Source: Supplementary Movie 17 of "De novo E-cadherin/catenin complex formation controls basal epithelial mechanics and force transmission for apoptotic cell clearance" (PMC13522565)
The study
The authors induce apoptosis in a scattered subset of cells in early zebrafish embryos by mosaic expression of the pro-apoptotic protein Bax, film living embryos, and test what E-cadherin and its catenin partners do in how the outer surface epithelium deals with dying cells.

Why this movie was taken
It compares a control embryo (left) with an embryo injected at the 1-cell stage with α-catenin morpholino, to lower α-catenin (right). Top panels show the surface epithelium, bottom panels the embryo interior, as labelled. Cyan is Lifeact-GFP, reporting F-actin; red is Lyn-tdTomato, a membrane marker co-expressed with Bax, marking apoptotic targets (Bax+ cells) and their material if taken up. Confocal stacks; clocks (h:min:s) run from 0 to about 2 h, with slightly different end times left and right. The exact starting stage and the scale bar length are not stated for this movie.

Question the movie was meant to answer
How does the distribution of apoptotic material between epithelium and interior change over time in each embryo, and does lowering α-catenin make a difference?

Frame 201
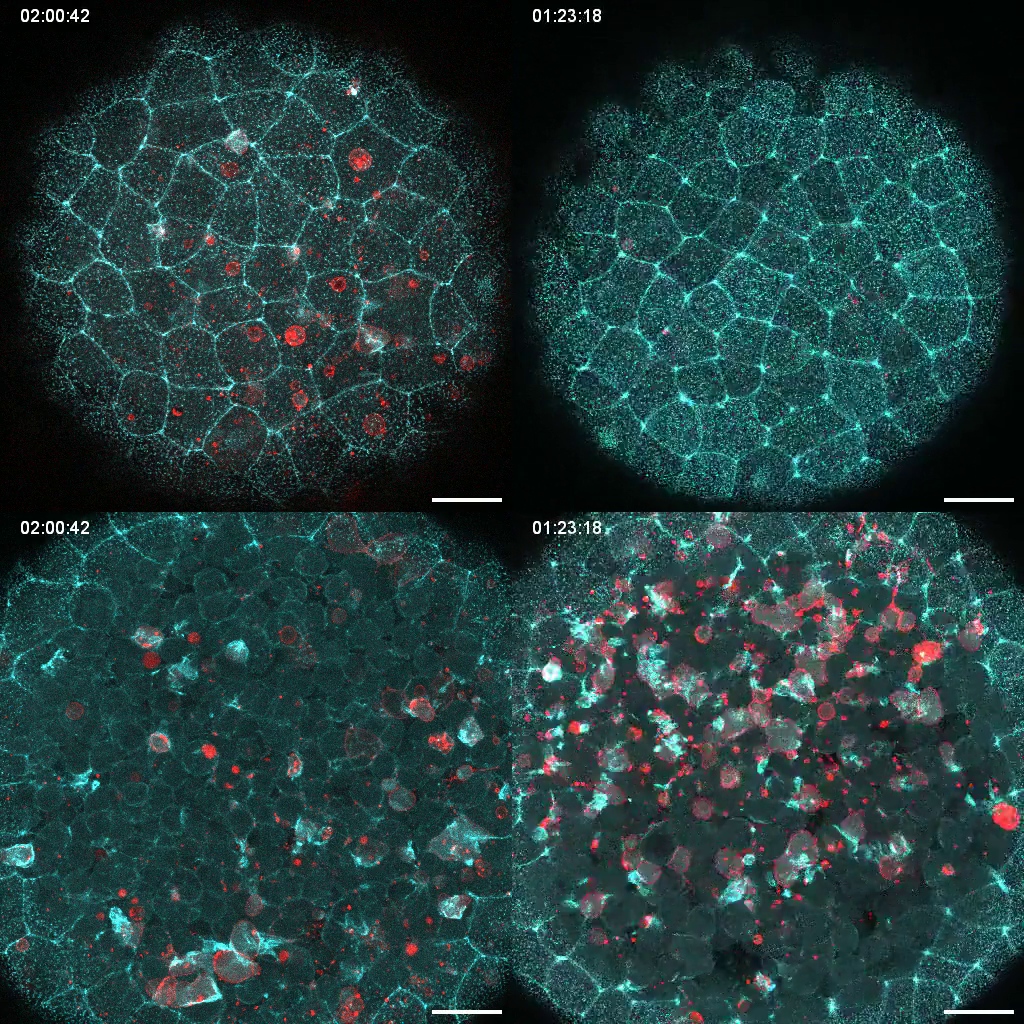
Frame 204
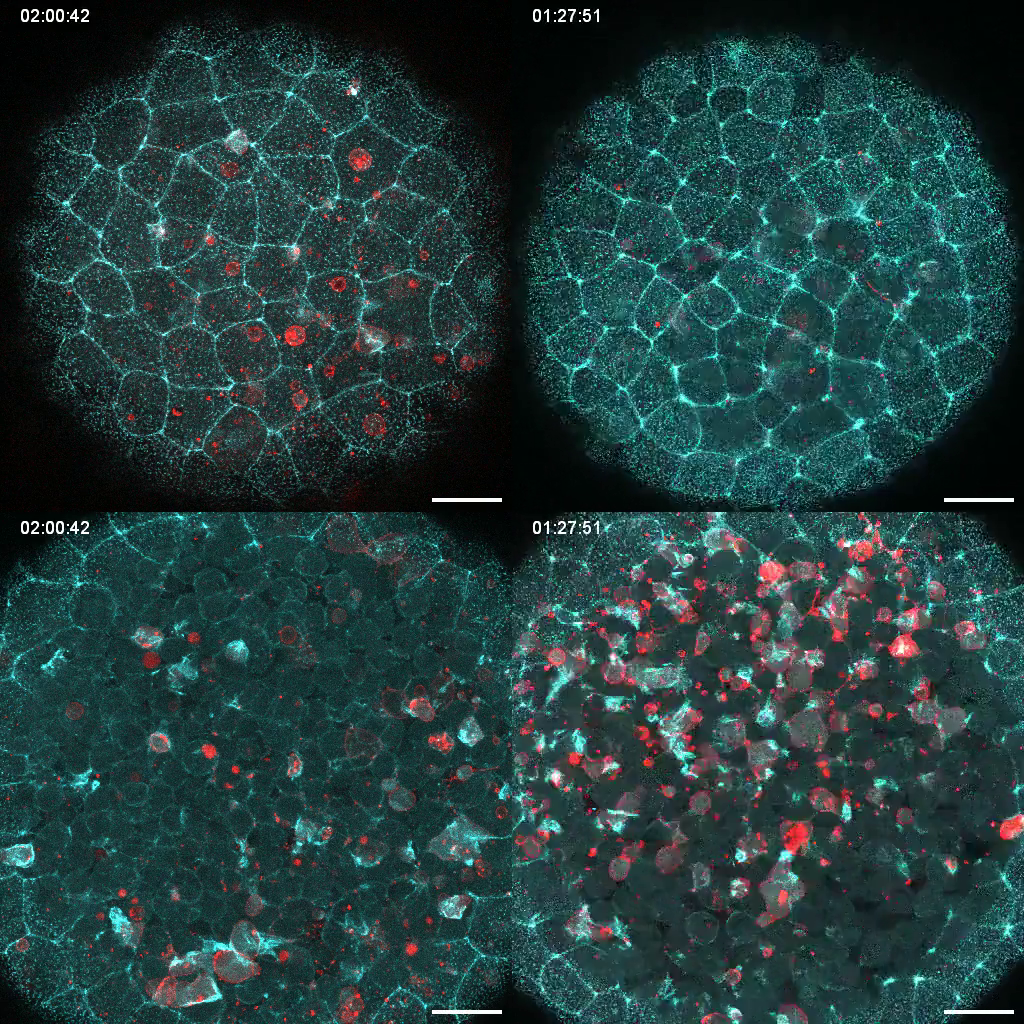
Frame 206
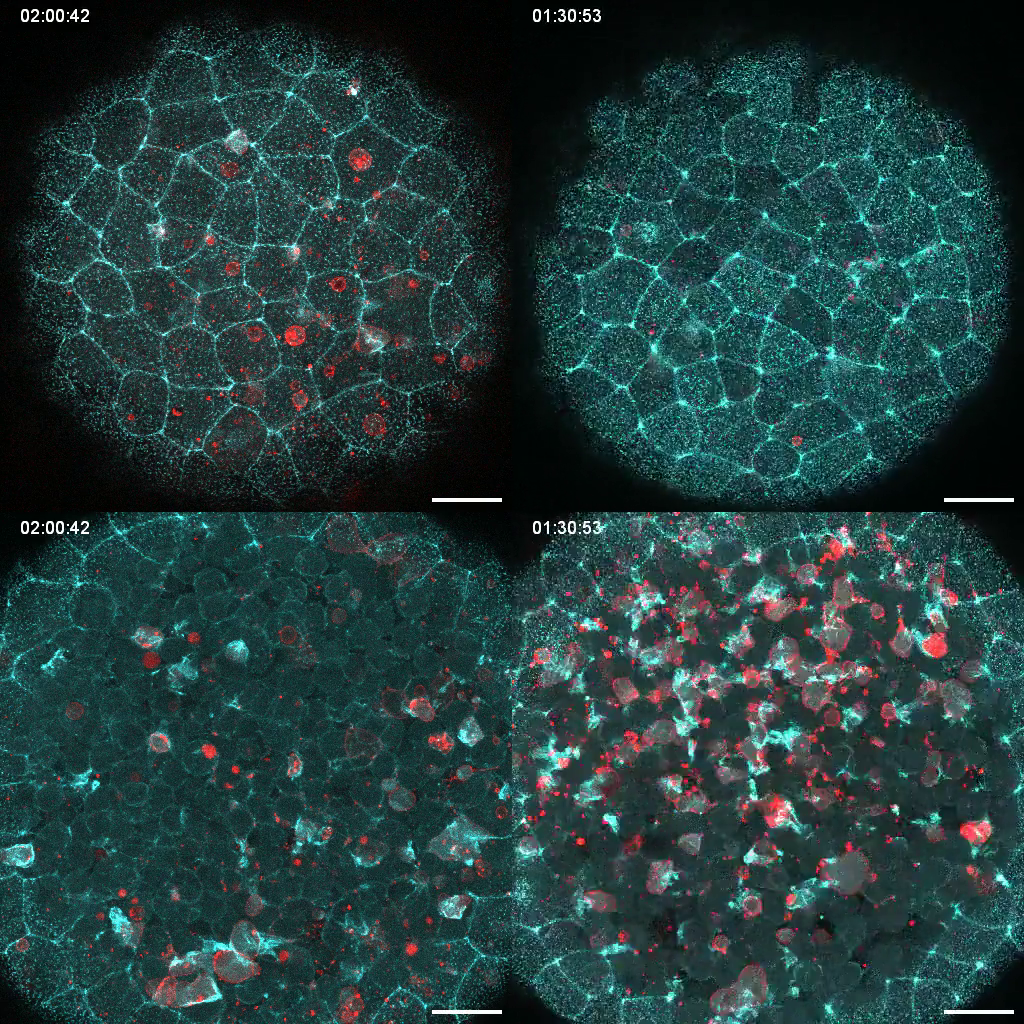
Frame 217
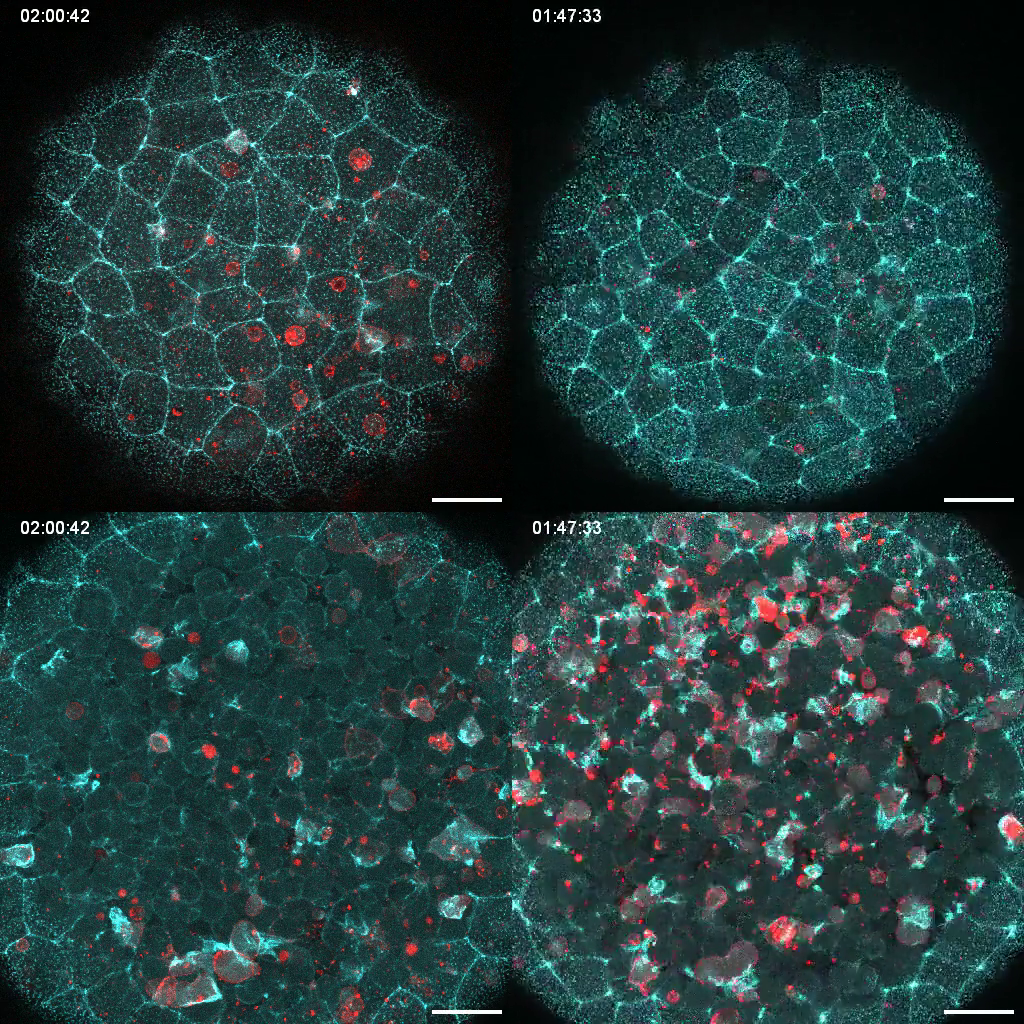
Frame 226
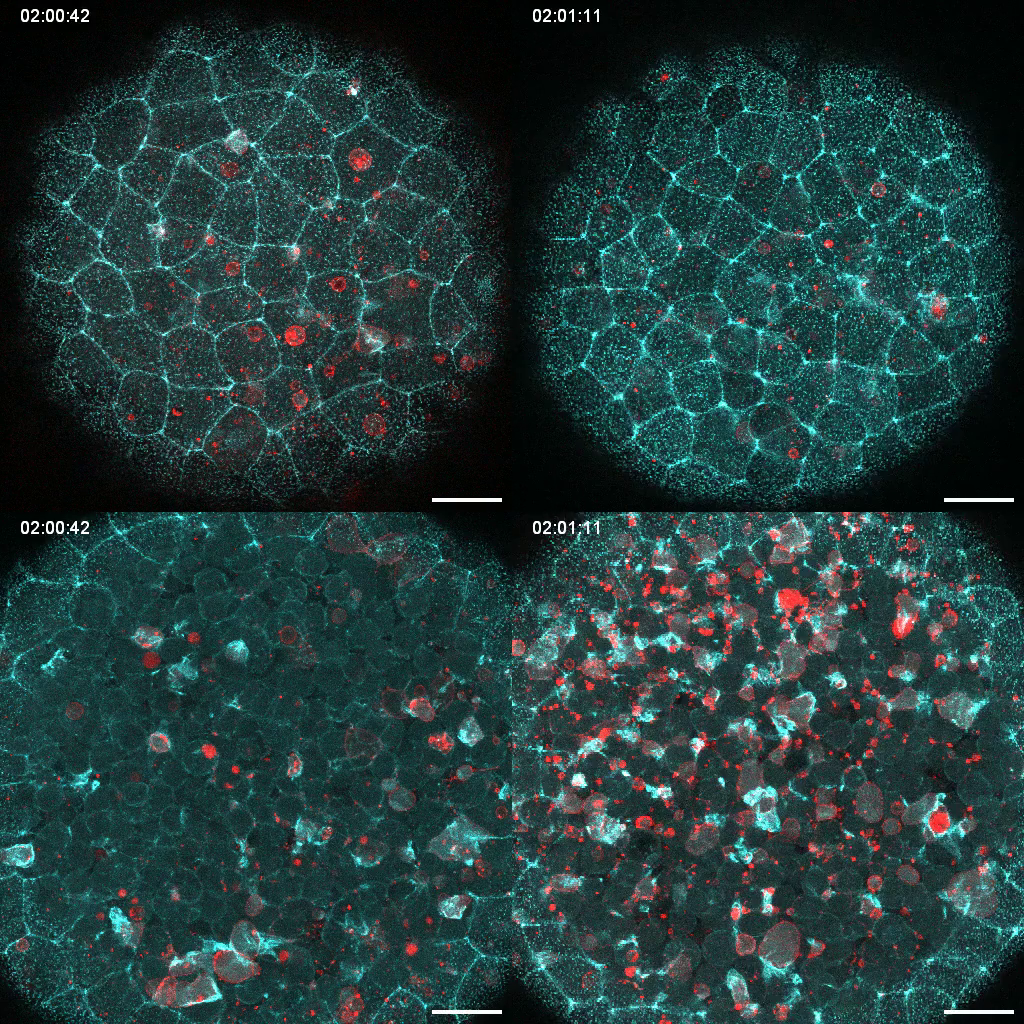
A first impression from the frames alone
Late uptake in the morphant may be size-selective: many tiny specks, few large bodies. Seen: by 2 h the morphant epithelium carries several dozen small Lyn-tdTomato specks, nearly as many as the control, but only a few rounded bodies, although large targets are plentiful below. Inference: small fragments or nibbled pieces may enter by a route that depends little on α-catenin, while holding or closing a cup round a large target needs the cadherin-actin link. Other explanations are that large targets are only delayed, or that specks are reporter in vesicles or unengulfed debris. The loss may therefore be in maximum cargo size, not in phagocytosis overall.

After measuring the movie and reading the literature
Residual uptake without α-catenin looks small, not spared
In the single α-catenin-depleted zebrafish embryo filmed, the surface cells at two hours show nearly as many tiny flecks of dead-cell material as the one control but fewer large bodies, yet relative to the debris waiting below, flecks of both sizes are scarce.

What could not be tested comes first: this movie has one control and one α-catenin morphant, no depth view and no acid-sensitive reporter. Internalisation, cause and repeatability in α-catenin morphants are untested.

The surface epithelium of the early zebrafish embryo swallows dying cells beneath it. The first reader saw many specks and few rounded bodies in the morphant epithelium at two hours, and suggested that only large cargo needs α-catenin.

The observation holds. Objects of 4 µm or more are 8 of 63 in the morphant and 27 of 89 in the control at a strict threshold (p=0.012), and 20 of 107 against 39 of 137 at a loose one (p=0.10). Smaller objects are about 89% of control. A cruder detector finds fewer morphant specks. Among objects of at least 3 µm, diameters do not differ significantly (p=0.30 and 0.13). Early morphant frames are nearly empty at the strict threshold, so specks are not noise.

The interpretation is only partly supported. The morphant interior holds much more debris of both sizes. Per object available below, the epithelial load is 2.8-fold lower for small and 10-fold lower for large objects. Small cargo is thus not spared. Timing also matters: uptake is still rising when the movie stops. Control frames with similar object number keep more large bodies at two of three thresholds, but those frames are near the control's end, and with the cruder detector earlier count-matched controls look like the morphant. The morphant was also refocused at frame 189, so deep phagosomes may be missed.

Of two other perturbation movies counted, one agrees. The E-cadherin morphant has a milder skew (21 of 89 against 39 of 105). With α-catenin lacking its actin-binding domain, neither specks nor bodies enter, 0 against 108 objects, although small ones lie below. That argues against a bypass for small cargo, in a different perturbation with coarser pixels.

The paper already reports smaller residual phagosomes after E-cadherin morpholino, DECMA-1 and p120 morpholino, pictures them in Supplementary Fig. 2F, and says in the review file that residual uptake in E-cadherin-deficient cells is restricted to small targets. DECMA-1 stalls uptake of targets up to 8 µm. For α-catenin I found efficiency but no sizes, and sizes below 3 µm were left out. Macrophages are known to need PI3K for large particles only.

My reading: a general, incomplete loss of uptake, probably bearing harder on large cargo, like the authors' other perturbations. New is only the α-catenin case and the uncounted specks, from one embryo.

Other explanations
(1) Delay or low loading only, about 25%: morphant uptake of both sizes is still rising at the end; early control frames 71-86 also have few large bodies (fraction 0.14-0.18 at thr 60, though 0.25-0.29 in the sparse frames 56 and 66) against 0.11-0.13 in morphant frames 224-226. My count-matched control frames (118-120) are close to the control's end, so that match tests loading better than delay. Against: cumulative interior exposure in the morphant is over twice the control's (4483 vs 1927 in the same units). (2) Focal-plane bias, about 10%: deeper phagosomes may be missed after the refocus at frame 189; needs the z-stack. (3) Specks are reporter vesicles, digested phagosome products or outside debris, about 7%: no depth or pH signal. Specks accompany large phagosomes in control too. (4) A true small-cargo route needing little α-catenin, about 8%: not excluded, since ΔABS is a dominant mutant in another embryo and that movie's coarser pixels (5 px minimum, about 1.9 µm) miss the finest specks; its control still shows 30-48 objects <4 µm late on.

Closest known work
PMC13522565 (opened; source) is nearest: same assay, smaller residual phagosomes after E-cadherin MO, DECMA-1 and p120 MO. Left as new: only the α-catenin morphant's size skew and the specks below 3 µm, from one embryo. PMC4634337 (opened): macrophages need PI3K and three RhoGAPs for large (>=5 µm) but not small particles; same size-dependent logic, different cell, receptor and molecule. PMC2991294 (not opened, search opening only): physical model of zipper phagocytosis across particle sizes. PMC4648412 (not opened): α-catenin loss impairs cell-in-cell formation in tumour cells; a different process. The authors' earlier epithelial phagocytosis paper was not found in the open collection.

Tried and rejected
Plain red-minus-green segmentation: biased by the brighter cyan on the right, replaced by slope-corrected red, but its results are kept above because they weaken the claim. Noise as the source of specks: rejected at threshold 60, with a possible floor of about 10 objects at threshold 40. Lack of large targets below: rejected. Pure delay: weakened by exposure, not excluded. Size shift among objects >=3 µm: looked for, not found. Early DECMA-1 movie: out of focus. Interior counts come from one plane with touching clusters and filled outlines, so ratios are approximate.

